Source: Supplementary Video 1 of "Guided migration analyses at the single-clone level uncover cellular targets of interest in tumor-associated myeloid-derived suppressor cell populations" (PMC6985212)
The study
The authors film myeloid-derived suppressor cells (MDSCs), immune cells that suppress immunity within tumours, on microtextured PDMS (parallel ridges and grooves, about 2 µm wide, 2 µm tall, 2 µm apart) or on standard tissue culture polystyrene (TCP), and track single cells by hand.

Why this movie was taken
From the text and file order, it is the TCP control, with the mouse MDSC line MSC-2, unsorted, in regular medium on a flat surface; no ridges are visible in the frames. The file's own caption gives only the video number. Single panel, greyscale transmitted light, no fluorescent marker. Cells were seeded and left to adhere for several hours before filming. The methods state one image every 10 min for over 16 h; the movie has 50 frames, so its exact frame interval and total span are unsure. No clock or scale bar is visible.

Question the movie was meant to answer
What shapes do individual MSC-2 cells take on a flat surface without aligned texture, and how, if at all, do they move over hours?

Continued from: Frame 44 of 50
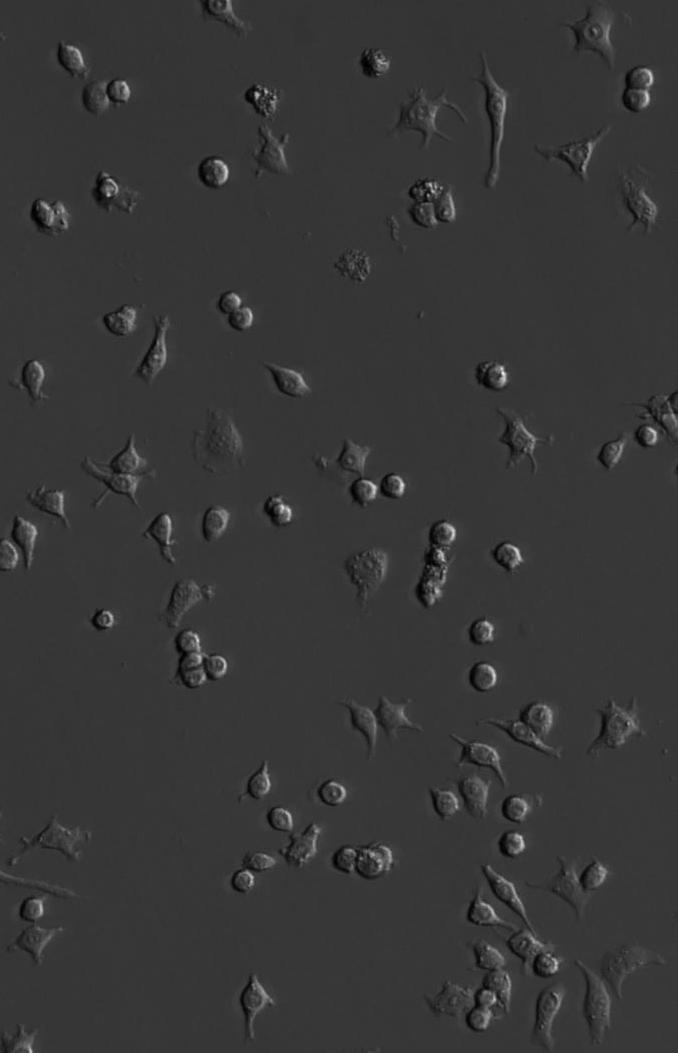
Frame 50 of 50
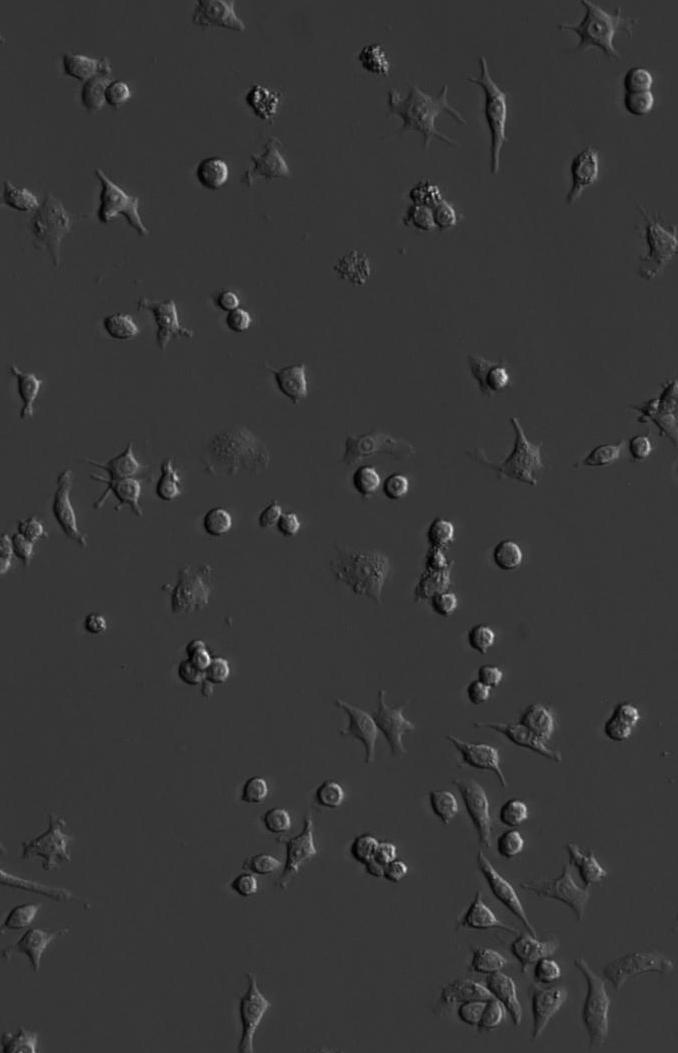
The MSC-2 population ends the film still proliferating, while migration remains local and without a shared direction. A large star at lower right withdraws, rounds into a smooth disc, holds it for about four frames, and is now pinching into two lobes. A persistent round cell between it and the central daughters also swells and splits into two, so persistent roundness does not always mean inertness. At the left edge a spindle with a long tail rounds up and divides, and at centre left a spread cell has withdrawn into a smooth disc, probably entering mitosis. Daughters again re-adhere unequally: right of centre one is flattened with its round sister against it, and at upper left one spreads at once while its sister stays round for several frames before putting out points. The lower cell of the central clump now reads the same way, as a flat sheet with a round body beside it, so it too probably divided.

Polarity still converts into modest travel. Left of centre, a small cell stretches, curls and compacts, ending over one round-cell diameter farther up beside spread neighbours. The upper-right sheet crawls down and outward by a similar distance, whereas the central daughters remain in place. Probably, without ridges, competing adhesions and fronts seldom sustain one axis. Elongated cells still point variously, and the granular cells near the top stay inert, consistent with death.

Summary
MSC-2 cells on flat plastic repeatedly build, erase and rebuild polarity. Spread cells push out processes, withdraw them through a compact shape and re-extend on new axes, often within a frame or two. Probably actin protrusion, adhesion and myosin contraction compete without one front lasting. Steps of one to one and a half round-cell diameters occur but often cancel: the upper-left cell advanced by frame 10, was back where it started by 17, and moved again by 24 and 30. The central star stayed anchored until about frame 31, was round at 32–34, divided at 35, and left spread daughters in place at 50.

About a dozen divisions occurred, most after frame 29: probable near the bottom at 13, clear at lower left at 23, lower right at 30, then many through 50. Mitotic discs typically lasted two to five frames; the bottom cell was round from the first frame to 12. At least four cells collapsed into knobbly bodies, probably dying (frames 21, 29, 31 and 43). At upper left, one small granular body merged with a cell it had adhered to (frames 35–37), possibly engulfment. The stated 10 min interval would make the film about 8 h, which does not match the stated 16 h, so frame numbers are the safer times.

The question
Individual MSC-2 cells are round, triangular, spindle-shaped, star-shaped or thinly spread, and many switch between these shapes. Elongated cells show no significant common axis in nine frames tested from 1 to 50 (alignment index 0.05–0.46, where 1 is perfect). In the study's first ridged movie the same measure gives 0.43–0.76, within about 11° of the ridges, so alignment would have been detected; only about 8–14 cells per frame could be scored. Movement is intermittent and local. With the shared field drift removed (itself about one round-cell diameter over the film), the upper-left cell ends about 1.6 diameters from its start, the right-of-centre cell roams about a diameter either way yet ends almost where it began, and the central star and its daughters stay put. The movie answers the shape question clearly and movement partly: a few cells can be followed, but there is no scale or certain interval for speed or persistence.

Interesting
First, sister cells often re-adhere unequally: at lower left, lower right, right of centre and upper left one daughter spreads while the other stays round for many frames, yet the central daughters spread together. This could reflect unequal inheritance of adhesion machinery, or local contact. The difference is clear; the cause is a guess. Live integrin or paxillin and actin reporters, followed across many sister pairs, would test it.

Second, many small round cells persist for most of the film, while some spread and at least one divides late. They could be a weakly adherent state or a distinct subset of this unsorted line. In other cells, partial loss of adhesion is enough to trigger actomyosin-driven rounding outside mitosis [PMC10165398]. I am moderately sure of persistence, unsure of identity. Cell-cycle and viability reporters, with sorting and replating, would help.

Third, clearance looks selective. Several granular, probably dead cells remain beside living neighbours, and the isolated one lasts from frame 1 to 50, yet the small upper-left body disappears into its neighbour after some thirty frames of contact. Mouse monocytic suppressor cells can engulf apoptotic neutrophils through the receptor MerTK [PMC11466183]; whether MSC-2 does so here is a guess, as overlap or fusion is not excluded. Annexin V labelling and pH-sensitive apoptotic targets, with and without MerTK block, would test it.

